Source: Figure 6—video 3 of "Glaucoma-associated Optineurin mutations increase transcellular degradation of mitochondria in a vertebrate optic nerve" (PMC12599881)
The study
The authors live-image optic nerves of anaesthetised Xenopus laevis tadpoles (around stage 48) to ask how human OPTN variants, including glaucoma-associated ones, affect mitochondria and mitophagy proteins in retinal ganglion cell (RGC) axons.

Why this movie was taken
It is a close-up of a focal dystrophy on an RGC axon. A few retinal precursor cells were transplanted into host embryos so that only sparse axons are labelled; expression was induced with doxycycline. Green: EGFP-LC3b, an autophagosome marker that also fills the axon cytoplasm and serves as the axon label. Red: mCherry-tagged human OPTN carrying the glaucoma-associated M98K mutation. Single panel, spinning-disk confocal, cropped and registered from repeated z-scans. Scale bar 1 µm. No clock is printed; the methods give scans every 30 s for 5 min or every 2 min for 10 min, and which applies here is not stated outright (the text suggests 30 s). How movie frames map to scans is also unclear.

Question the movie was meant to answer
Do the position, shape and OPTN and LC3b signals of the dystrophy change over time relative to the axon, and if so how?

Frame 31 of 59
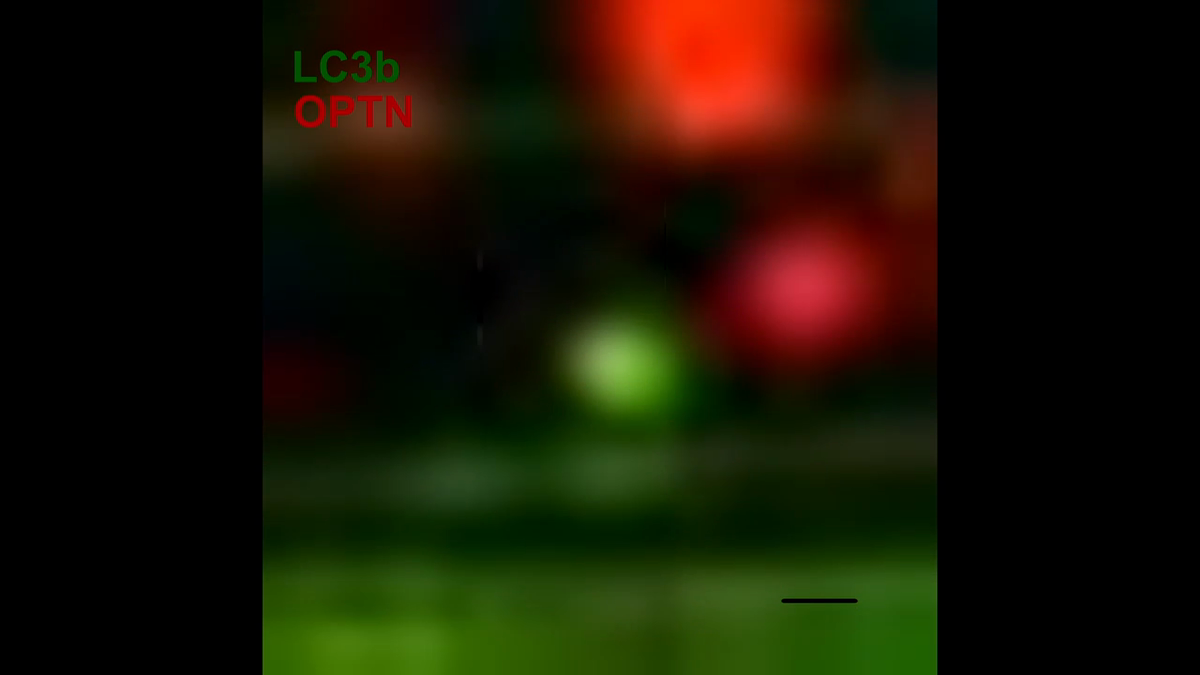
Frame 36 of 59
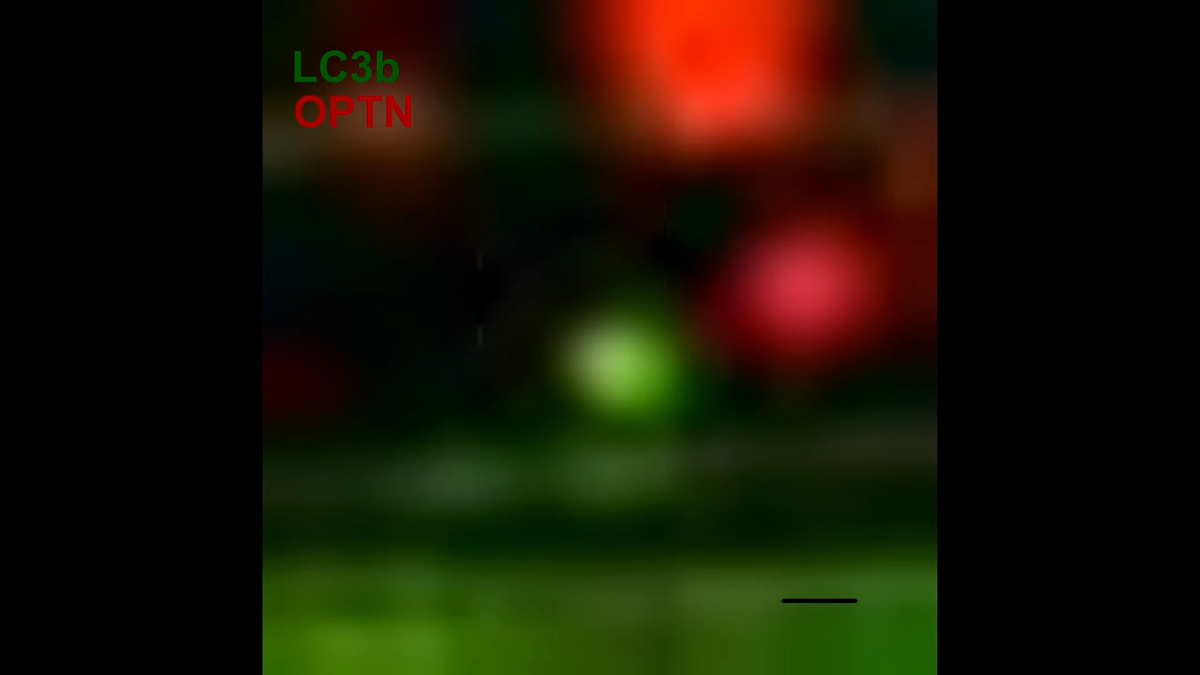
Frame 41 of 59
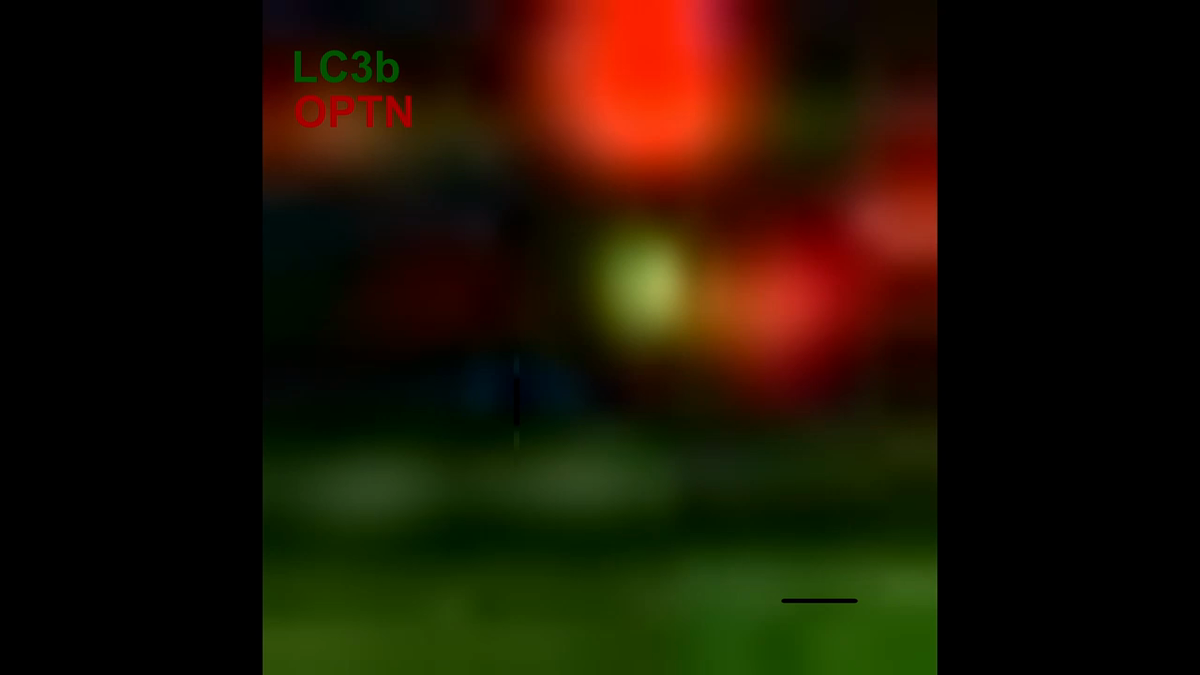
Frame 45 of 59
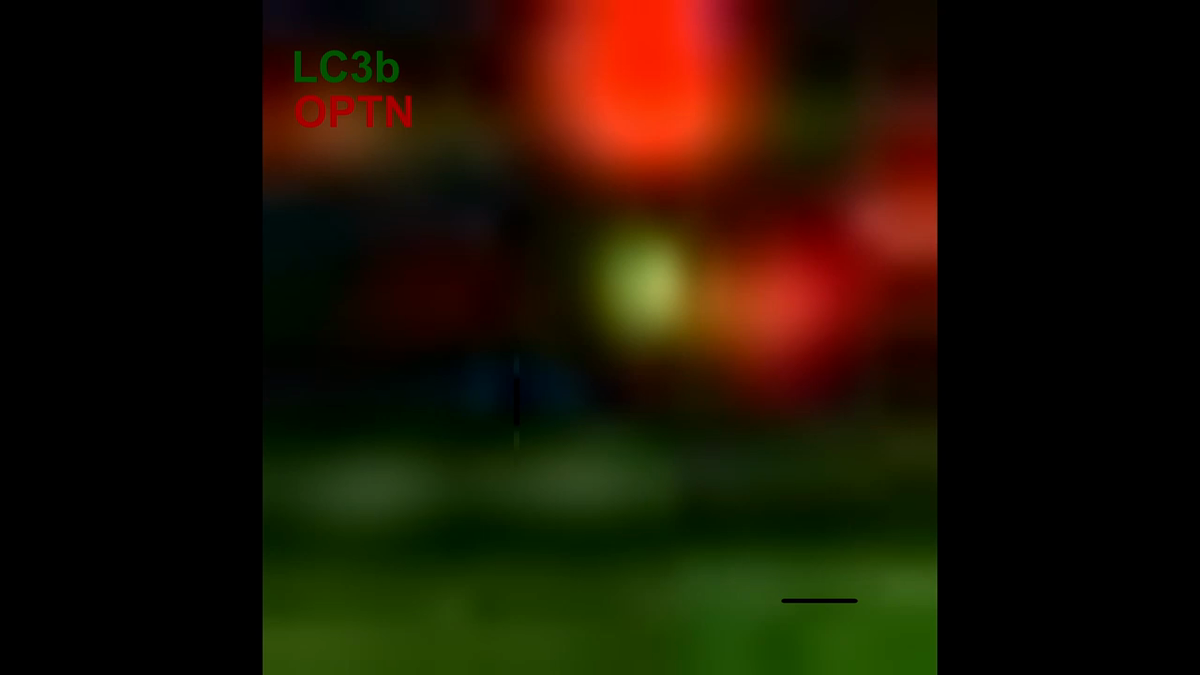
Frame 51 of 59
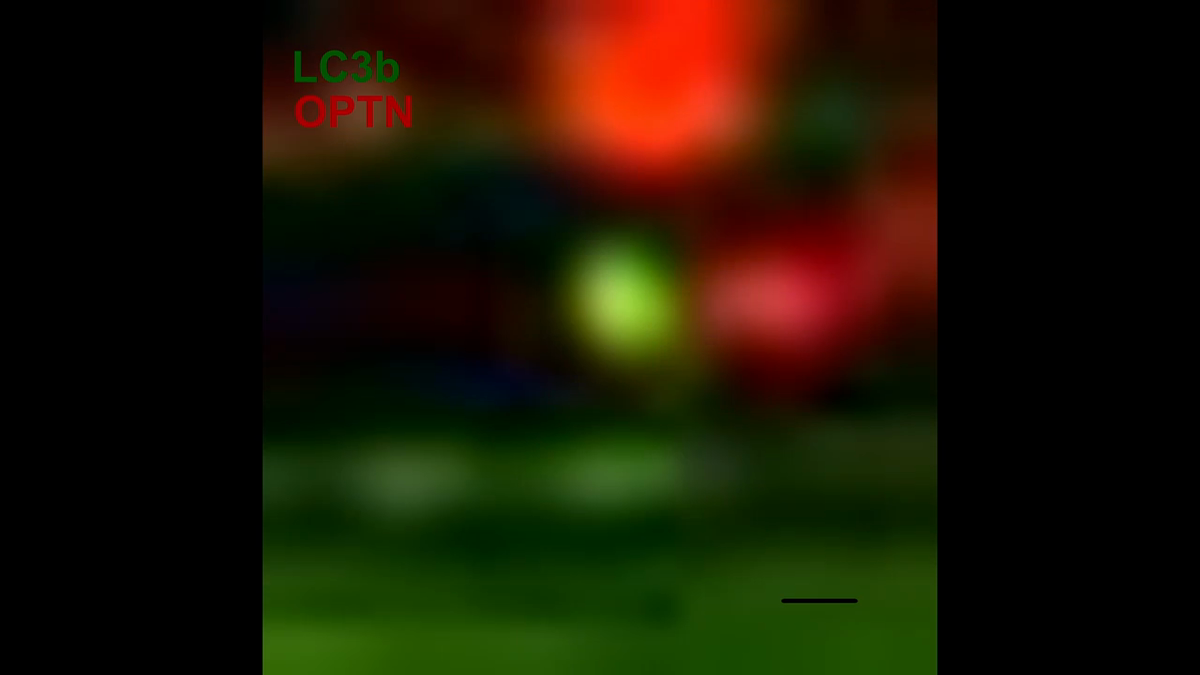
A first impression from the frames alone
The LC3b-rich body jumps about 1 µm away from the axon in one interval and stays away in the next distinct scan. Seen: the body stays about 1.3–1.5 µm from the faint strand through frame 36, then lies about 2.6 µm away by frame 41 and about 2.4 µm away at frames 51–55. The strand and the near edge of the shaft keep their mutual spacing, so drift or misregistration does not explain it. LC3b signal between body and strand falls to surrounding levels. Established: in the optic nerve some axonal mitochondria leave in evulsions that astrocytes take up. Inference: a late, step-like move after several stable scans suggests a tether that yielded or was pulled, not gradual drift. A dim trace at frame 51 leaves a thin tether possible, and a similar object could have replaced the body between scans.

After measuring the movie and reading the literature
Nerve-fibre bulge abruptly separates, already reported
In one living tadpole optic nerve, a small bulge beside a nerve fibre moves about 1 µm farther away between two scans and is still away in the next; the authors already plot this event as "pinching-off", and the images cannot show whether the link is fully cut.

What cannot be tested comes first: this movie has no membrane label, no phagocyte label and no raw 3D stack, so severing, pulling and even the axon of origin are inferences. The count is one event, seen in seven independent scans, because the 59 frames repeat each scan about ten times.

In five scans an LC3b-rich bulge lies 1.1-1.4 µm from a faint axon strand. In the sixth it is 2.66 µm away and in the seventh 2.35 µm. Reading the strand far to the left or right gives the same step, as does the shaft edge (2.69 to 3.95 µm). Strand and shaft keep their spacing across the step (1.36, 1.29, 1.34 µm), so whole-image drift does not produce it. The old site empties, and a body of similar size and brightness is seen at the new one. The reader's observation is confirmed.

The interpretation is only partly supported. One sample per interval shows that the move was quick on that scale; it does not show a tether yielding or a pull. Complete severing is also uncertain. At a fixed threshold no gap exists in the first five scans, then 1.30 µm in the sixth, but only 0.71 µm in the seventh, where weak green runs from the body towards the strand. I tested that ridge against the rest of the dark zone: over its full height it is no stronger than unrelated structures. So it neither proves a tether nor lets one be excluded. Part of the neck before the step is blur.

The source paper already reports this event. Figure 6F plots distance at zero through 2 min and about 1.65 µm afterwards, Figure 6D iii outlines the axon, and the text calls the detachment acute, within a 30-s interval. Figure 6F has one more time point than the movie, and its flat plateau differs from the slight return I measure.

The neighbouring OPTN-rich body came closer mostly before the step (4.31 to 2.70 µm, then 1.81 and 2.15). This ordering is suggestive only, since beads on the strand also shift. The nearest outside paper opened describes worm exophers that keep a thin nanotube before release (PMC10023159). The only comparable movie shows no such step, but only four of its scans could be scored.

Verdict: a real displacement in one event, already the authors' own plotted result. What remains is a small caution about whether the link was fully cut.

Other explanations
1) Stretched but still tethered. For: weak ridge in the last scan (39-47 at x 671, against 24-31 on the left and 22-26 on the right at y 382-414). Against: absent in the sixth scan (19 vs flank max 20), and over a full 48-px height it is no stronger (4.8) than another structure in the same scan (4.4) and weaker than unrelated ones in other scans (up to 19.8). About 0.3.
2) One body replaced by another. For: coarse sampling, projection, no 3D stack. Against: matching size and brightness, old site emptied. About 0.1.
3) Local tissue, registration or depth shift. For: strand bead spacing varies between 1.99 and 2.85 µm, neighbouring red bodies drift, interpolation marks are visible. Against: strand-shaft spacing is steady (1.36, 1.29, 1.34 µm) across the step. About 0.05-0.1.
4) Body only lay next to this strand and was never joined to it. For: near-scan neck is partly blur. Against: below-body signal exceeds the side in scans 2-5 at 70 px. About 0.15, overlapping the others.

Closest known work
PMC12599881 (source, opened): the same event, plotted and interpreted the same way; nothing is left as new in the step itself. PMC10023159 (opened, passages), nearest outside paper: worm neuron exophers bud off, first stay linked by a thin nanotube, then are engulfed, with phagocyte force suggested for severing; it differs in being worm somata, not vertebrate RGC axons. PMC11386954 (abstract opening only): mechanical force promotes exopher extrusion. Davis et al. 2014 (mouse optic nerve head) is known here only through the source paper, not opened.

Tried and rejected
Whole-image drift: rejected, strand-shaft spacing steady across the step. Dependence on where the strand is read: rejected, three positions agree. Object swap: made unlikely, not excluded. Last-scan tether as a firm result: rejected, because its full-height contrast (4.8) is matched or exceeded by unrelated structures. OPTN rise in the body (red 104 to 133): not new (Fig 6F') and confounded by spill from the red body 1.8-2.2 µm away. Neighbour approach as a cause: not claimed, as lateral strand beads shift and offsets against a bead (3.97, 3.03, 2.84, 2.66, 2.73, 2.32 µm) do not give a clean reference. Loading-movie control: 3.49-3.78 µm in 4 scorable scans, no such step, while its lower structure fades; a weak control.

